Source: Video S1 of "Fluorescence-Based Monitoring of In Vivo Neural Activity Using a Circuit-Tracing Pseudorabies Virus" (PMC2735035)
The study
The authors put the calcium sensor G-CaMP2 into the pseudorabies virus tracing strain PRV-Bartha (recombinant PRV369) and image infected neurons in culture and in living mice.

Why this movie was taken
To record activity without any applied stimulus in submandibular ganglia, parasympathetic ganglia that innervate the salivary glands. Virus was injected into the submandibular glands of adult mice; ganglia were later lifted on a small platform and imaged by two-photon microscopy under isoflurane, at 35°C. Greyscale shows G-CaMP2 fluorescence (brighter when calcium rises) in infected neurons; uninfected cells have weak punctate autofluorescence. Three separate recordings play one after another: 24, 48 and 72 hours post inoculation (hpi); the opening frame is labelled 24 hpi. Each is 800 frames at 2 ms per line, 256×256 pixels (about 0.5 s per frame, about 7 min), played 20 times sped up. The file repeats many frames, so file frames are not acquired frames. No scale bar is seen in the frames supplied.

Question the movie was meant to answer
What calcium activity, if any, do infected neurons show without stimulation, and does it differ between the three times after inoculation?

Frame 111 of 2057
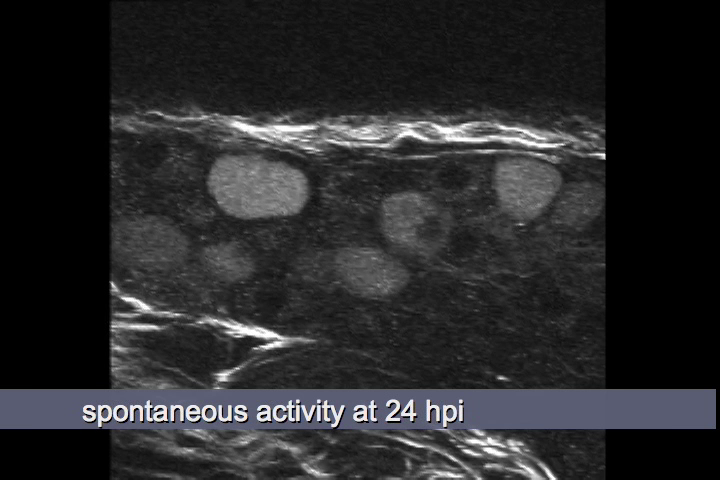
The submandibular ganglion is a parasympathetic relay: its neurons receive cholinergic synapses from preganglionic axons arriving from the brainstem and send their own axons into the salivary gland, where they drive secretion. Mouse neurons here are known to have few or no dendrites and typically one dominant input, so they normally fire when that input fires. PRV injected into the gland enters the axon terminals and travels retrogradely to the cell body, where the viral genome is expressed and G-CaMP2 is made. Action potentials open voltage-gated calcium channels, so firing should appear as brief brightening of the soma. With no stimulus applied, the recording asks whether infected neurons fire anyway, and whether this changes as infection proceeds.

At 24 hpi the virus has already reached the ganglion and its reporter is being made: about seven rounded somata carry G-CaMP2 signal, two of them strongly, beneath a sheath of bright wavy fibres, probably collagen. The labelled somata have smooth, intact outlines, with no obvious swelling or blebbing. Darker gaps between them probably include uninfected neurons. The unequal brightness could reflect sensor amount, focal depth or resting calcium; one frame cannot separate these or show whether any cell is firing.

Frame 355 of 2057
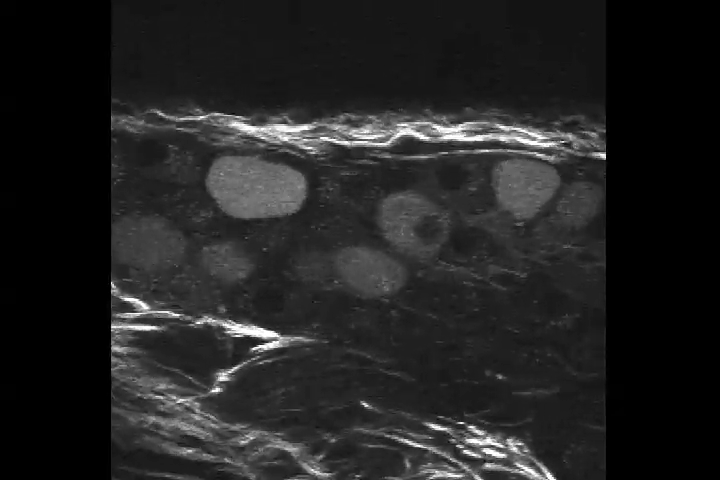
One infected neuron fires at 24 hpi while the rest of the ganglion stays quiet. Over a little more than two minutes of recording, the large dim neuron beside the lower connective-tissue strands brightens throughout its soma by about 40%, reaches its peak within about three seconds, declines over roughly 16 seconds and is back at baseline before the current frame. Its close neighbour and the brightest soma stay level during the event, and the tissue does not shift enough to explain it, so this is a calcium rise confined to one cell.

G-CaMP2 itself recovers in well under a second after a short train of spikes (PMC2262942), so a signal lasting this long probably means sustained firing or prolonged calcium entry rather than one or two spikes. The drive could be the cell's own preganglionic axon or virus-altered excitability.

The other labelled somata show no transient, so their unequal brightness probably reflects sensor amount, depth or resting calcium. Quiet somata are not necessarily silent: G-CaMP2 detects single spikes in only some neurons, and brief events could fall between the frames seen here. The somata keep their intact outlines.

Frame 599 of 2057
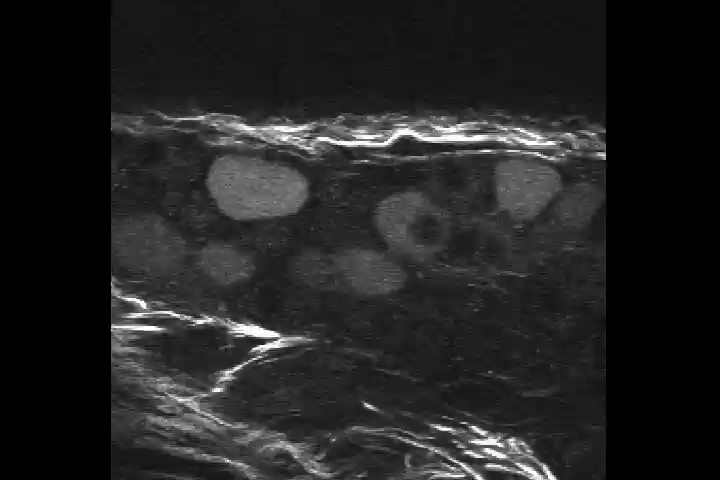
The infected ganglion is quiet through roughly another two and a half minutes at 24 hpi: no labelled neuron shows a clear G-CaMP2 transient in the frames sampled. The large dim neuron beside the connective-tissue strands does not brighten again, so its earlier firing was an isolated event rather than part of a regular rhythm. The brightest soma dims by a few per cent and the faint neighbour of the central soma becomes a little clearer. Such slow, small changes fit bleaching or a slight change in focal plane better than calcium signalling.

The quiet probably means that preganglionic drive is low under isoflurane and that infection has not yet made these neurons fire often, although brief or sparse spikes could be missed. One soma keeps a dark, off-centre hollow, probably a nucleus from which the sensor is largely excluded. Intact outlines still give no sign of cell damage.

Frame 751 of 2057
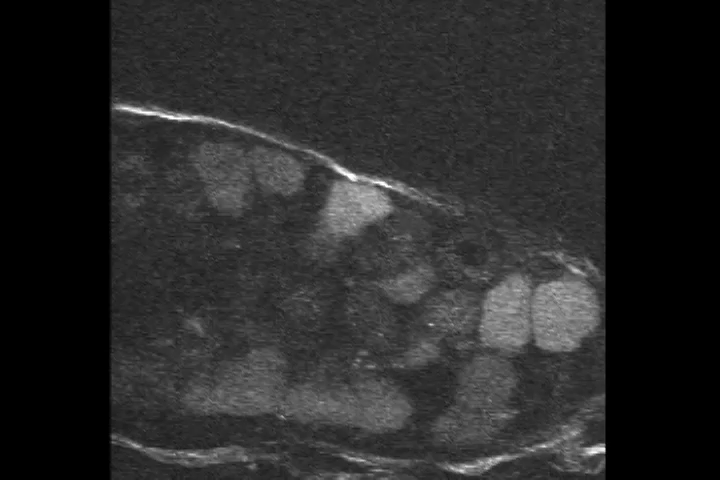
The 24 hpi ganglion stays quiet to the end of its recording: every labelled neuron holds a near-constant G-CaMP2 level, with no clear transient in the frames sampled. The hollow soma now shows sensor-filled cytoplasm all the way around its dark centre, which strengthens the reading of that hollow as a nucleus. Slight focal drift is enough to explain the change.

The movie then cuts to a different field, by sequence the 48 hpi recording. Roughly ten or more neurons carry signal here, packed beneath a thin connective-tissue capsule. This fits more neurons expressing viral genes a day later, as virus keeps arriving from the gland, but a different site could also simply be denser. The two brightest somata sit side by side with a dark seam between them, so they still look like separate cells. Background and noise are higher, so brightness cannot be compared with 24 hpi, and one frame cannot show whether any neuron is firing.

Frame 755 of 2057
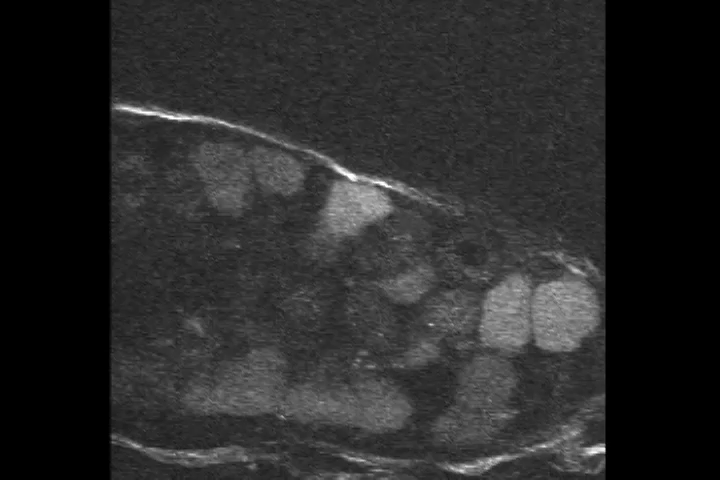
No labelled neuron in the 48 hpi ganglion changes its G-CaMP2 signal here: the paired bright somata, the wedge-shaped neuron against the capsule and the dimmer cells below all match the previous frame. Even the fine noise looks the same, so this is probably the same acquired image repeated, with little or no recording time having passed. The match therefore says nothing about whether these neurons are quiet or firing. Whether infection has raised their spontaneous activity by 48 hpi still has to be judged from later frames, where a calcium transient would show as one soma brightening and recovering while its neighbours and the capsule stay put.

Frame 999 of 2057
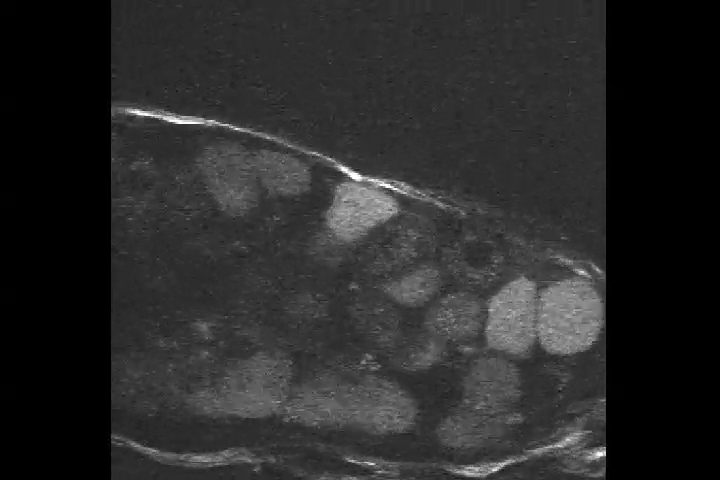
The infected neurons at 48 hpi, a time point the caption now confirms, are as quiet so far as most cells were at 24 hpi: over roughly the first two and a quarter minutes of recording, none shows a clear G-CaMP2 transient in the frames sampled. The bright pair, the wedge-shaped neuron under the capsule and the broad dim somata along the lower edge all hold their relative brightness. Another day of infection has therefore not produced obvious sustained firing in these cells, though brief or sparse spikes could still be missed.

The speckled round soma beside the bright pair becomes better outlined, and the dim cell below the pair looks more clearly two-lobed, but the capsule and neighbouring cells shift too, so small focal movement explains this better than calcium. The bright grains among the dim central cells stay put, fitting the punctate autofluorescence known in uninfected cells. The labelled somata keep smooth, separate outlines, with no visible swelling or fusion.

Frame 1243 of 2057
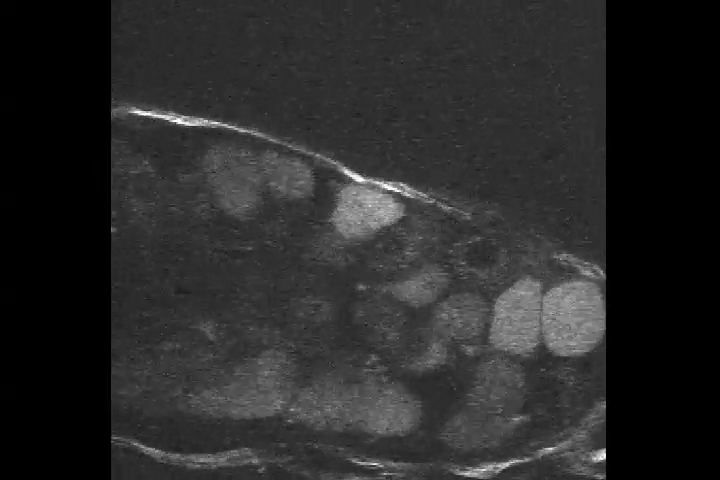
One infected neuron fires twice at 48 hpi. Early in this stretch of nearly three minutes, the small tapered soma between the wedge-shaped neuron and the bright pair brightens by more than a third and recovers within about three to five seconds. Some 25 seconds later it rises again by about a third, over a few seconds, and recovers. Its neighbours and the capsule do not change with it, so these are calcium rises in one cell, probably short spike bursts, shorter than the event seen at 24 hpi. Both rises are strongest in one part of the soma, perhaps because only that part lies well in focus.

The bright pair, the wedge-shaped neuron and the broad dim somata show no clear transient in the frames sampled. In cultured sympathetic neurons, PRV couples infected cells electrically through fusion pores, so that they can fire together; Bartha delays this but does not abolish it (PMC2763221). Nothing like that shows here: the tapered neuron fires alone, although steady signal in the touching pair cannot exclude silent coupling. Anaesthesia probably keeps preganglionic drive low. Somatic outlines stay intact.

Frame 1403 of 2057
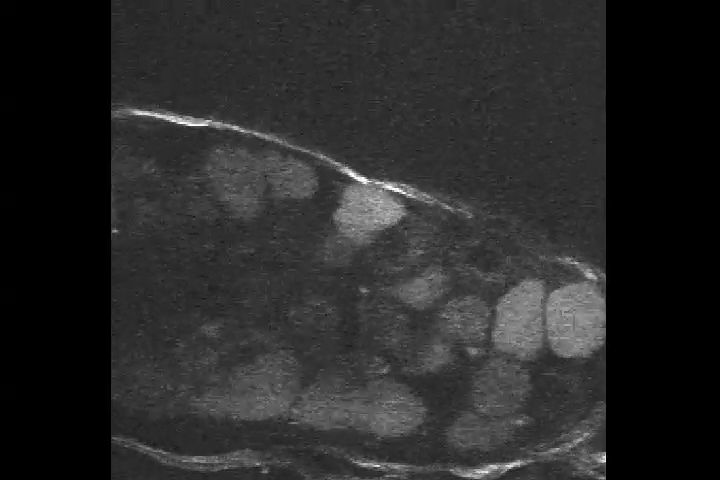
A second infected neuron becomes active late in the 48 hpi recording. After more than a minute without change, the outer neuron of the bright pair brightens by about 13% across its whole soma and recovers over some 10 to 15 seconds, while its touching partner stays flat. This fits a modest calcium rise in one cell, and it argues against strong electrical coupling across the seam between the two. The wedge-shaped neuron under the capsule and the broad dim somata show no transient in the sampled frames, and the tapered neuron does not fire again. Infection has therefore brought occasional firing in single cells by this stage, but no obvious sustained firing, and sparse spikes could still be missed.

The dim two-lobed cell below the bright pair now looks like two rounded somata separated by a dark seam. They probably lay partly overlapped in depth, because neighbouring cells and the capsule shift slightly as the seam sharpens. Division is not a plausible explanation, since these mature neurons are postmitotic. The bright pair keeps its own seam, with no visible sign of fusion.

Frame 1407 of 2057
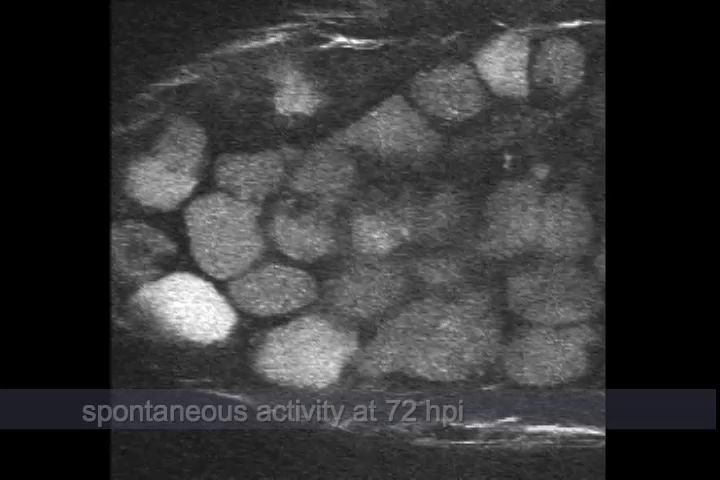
The 48 hpi recording ends with only three clear G-CaMP2 transients seen, in two neurons, and the movie cuts to a different field, captioned 72 hpi. About twenty neurons are visible here, packed almost edge to edge between connective-tissue sheets. This fits infection reaching more ganglion cells as virus keeps arriving from the gland and viral genes are expressed for longer, although a denser site or a better focal plane could also explain it. The faintest, speckled somata may be uninfected cells showing only autofluorescence.

One neuron at the ganglion's edge far outshines its neighbours. It could hold more sensor after earlier or heavier infection, have raised resting calcium, or be caught during firing; only later frames can separate these. Most of the sharply focused somata keep smooth outlines and dark seams, so three days of infection has caused no obvious lysis or fusion in this plane. Whether these cells are more active than at 48 hpi cannot be judged yet.

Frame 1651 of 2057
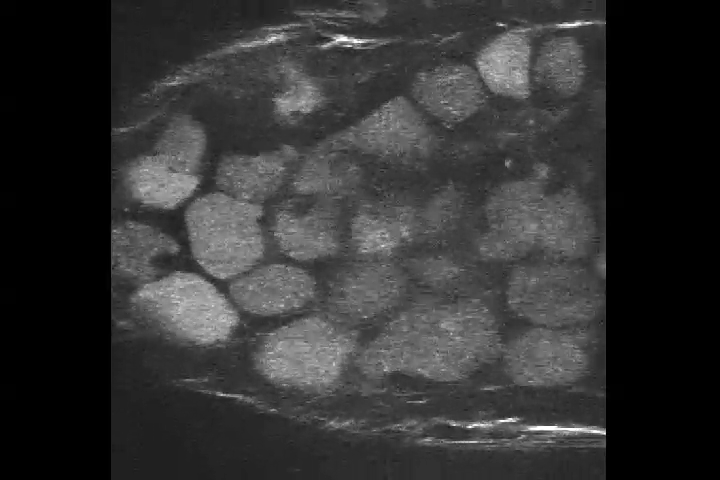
The infected ganglion is now active in many cells without any stimulus, far more than at 24 or 48 hpi. The edge neuron that outshone its neighbours is caught in mid-event: it falls by about a third to a steady level. The neuron next to it on the ganglion's border brightens briefly and then falls too. Unlabelled background and most other somata hold their level meanwhile, so this is recovery from firing.

Over the rest of roughly two and a quarter minutes, activity passes from cell to cell. The small neuron above the large oval one rises by about 40% and declines over more than a minute and a half. The large oval neuron jumps by nearly half, and the smaller oval neuron touching it follows about five seconds later; both stay raised for some 30 seconds. Across the ganglion one clustered neuron rises, then another below it, the latter starting together with the outermost neuron of the row under the capsule, which it does not touch.

The delay between the two ovals argues against strong electrical coupling, which would act within milliseconds; related input or coincidence is more likely. Such long signals probably reflect sustained firing rather than single spikes. Virus-raised excitability is a likely cause, though stronger preganglionic drive or lighter anaesthesia is possible. Somata remain intact.

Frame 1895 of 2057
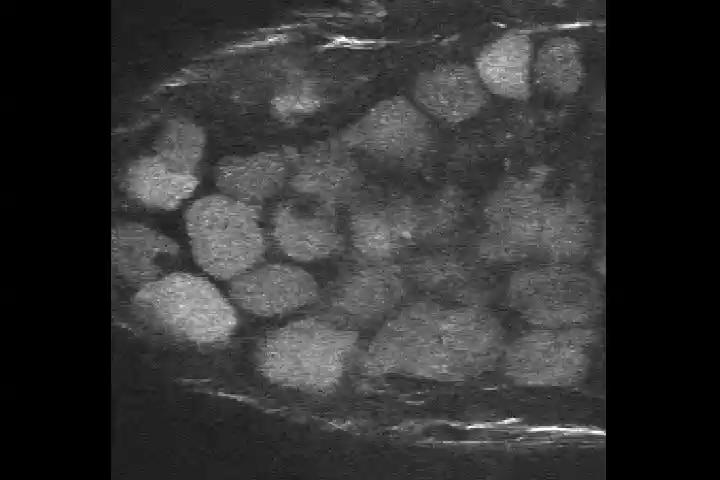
The 72 hpi ganglion keeps firing without a stimulus, mostly one neuron at a time. Over roughly two and three quarter minutes, the lower neuron of the touching pair at the ganglion's tip brightens by nearly 40% throughout its soma and recovers after about 16 seconds. A rounded neuron in the row under the capsule then rises more modestly for about half a minute, overlapped by a faint second rise in the small neuron above the large oval one. The edge neuron that was bright at the start fires again, up nearly 40% for about 14 seconds. Next the outermost neuron of the row fires a second time, along with a weaker rise in the speckled neuron between the edge neuron and the tip pair. Finally a dim neuron just above the hollow soma jumps by nearly 30% and recovers. The tissue hardly moves, so focal shift does not explain these events.

The tip neuron's upper partner stays flat despite their contact, which argues against strong electrical coupling between those two. The two oval neurons that rose one after the other earlier stay steady. Scattered, repeated transients fit separate preganglionic inputs or virus-raised excitability in individual cells; the recording cannot tell these apart. The sharply focused outlines remain intact.

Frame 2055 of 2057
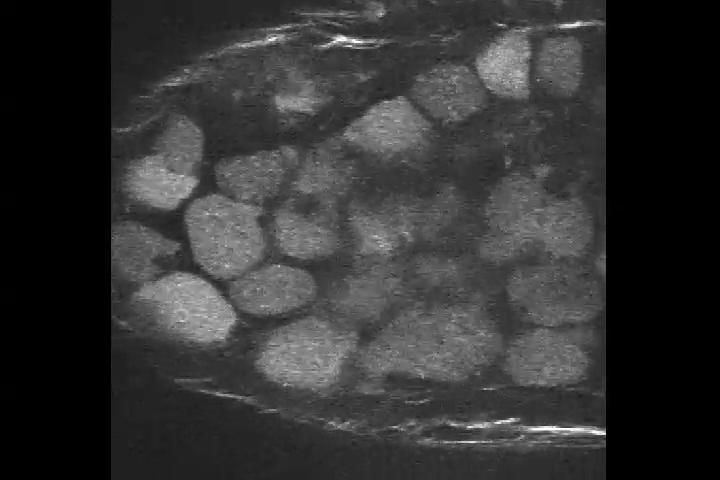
The 72 hpi ganglion fires sporadically to the end of its recording, with different neurons active in turn over a little less than two minutes. The smaller oval neuron brightens and recovers first, then the outermost neuron of the row under the capsule, for the third time, then the lower neuron of the tip pair. As the tip neuron recovers, the border neuron next to the edge cell, active at the start of this recording, fires again. The isolated cell beneath the capsule also flashes briefly in one part. In the clear events each soma brightens as a whole while its neighbours stay steady, which fits calcium entry during spikes.

The tip neuron has now fired at least twice, again without its touching partner, so some cells are repeatedly active. The smaller oval neuron rises without the larger one that it once followed, which further weakens the case for strong coupling there. A diamond-shaped neuron in the row jumps by about 20% a few seconds before the end; the tissue is still, so it was probably firing when the recording stopped.

In the sampled frames, spontaneous transients are rare at 24 and 48 hpi and common at 72 hpi. This probably reflects virus-raised excitability, although different fields, sensor levels or preganglionic drive could contribute. Outlines remain intact.

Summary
Submandibular ganglion neurons relay preganglionic commands to the salivary gland. PRV369 enters their axon terminals in the gland, travels back to the soma and makes G-CaMP2, so calcium entry during spiking brightens the infected cell. Three recordings of about 7 min each show different fields. At 24 hpi (frames 111–750), one of about seven labelled neurons fired once, rising about 40% for roughly 16 s near frame 305. At 48 hpi (frames 751–1405), two of ten or more labelled neurons showed three transients: a small tapered neuron twice, near frames 1009 and 1045, and the outer neuron of the bright pair, more weakly, near frame 1373. At 72 hpi (frames 1407–2055), at least twelve of about twenty neurons brightened clearly, usually by 20–50% for 14–35 s, and at least five of these did so more than once. Most events involved one neuron, though some overlapped. Somata in focus kept intact outlines throughout. Later infection probably raised excitability, although preganglionic drive was not measured.

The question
Infected neurons do fire without stimulation at all three times: rarely at 24 and 48 hpi, and in many cells at 72 hpi. The movie answers partly. One field per time point cannot establish that infection time caused the difference, and there is no uninfected control. In uninfected mouse ganglia outside the body, no spontaneous synaptic potentials were seen (PMC12846174), but those ganglia lack their brainstem drive. Sensor level, anaesthesia and field could contribute. The quiet at 48 hpi is not explained simply by a sensor that fails at that age, because in the companion recording at 48 hpi neurons respond clearly to sensory stimulation. G-CaMP2 and frames sampled about 2.7 s apart could both miss single spikes or brief events.

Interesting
First, contact between cells did not make them fire together. The smaller oval neuron followed its touching partner by about 5 s and later rose alone; the lower tip neuron fired twice without its partner, as did one of the bright pair at 48 hpi. In cultured sympathetic neurons PRV causes electrical coupling, delayed but not abolished in Bartha (PMC2763221). Strong coupling looks unlikely here. Confidence is moderate. Paired recordings, dye transfer and ganglionic nicotinic block would test this.

Second, Bartha raises firing by 18 hpi in cultured neurons (PMC2763221), whereas widespread activity appears here only at 72 hpi, and even then several neurons stayed steady. Virus must first travel from the gland, so cells may be at different infection stages; uneven preganglionic input is the alternative. Confidence is high for the unevenness, low for the cause. Imaging followed by viral-protein staining, with and without cutting the preganglionic nerve, would separate these.

Third, most transients at 72 hpi lasted tens of seconds, far longer than G-CaMP2's own recovery (PMC2262942). This suggests sustained firing or slow calcium clearance. Confidence is moderate for the duration, low for the cause. Electrical recording from an imaged neuron would tell these apart.

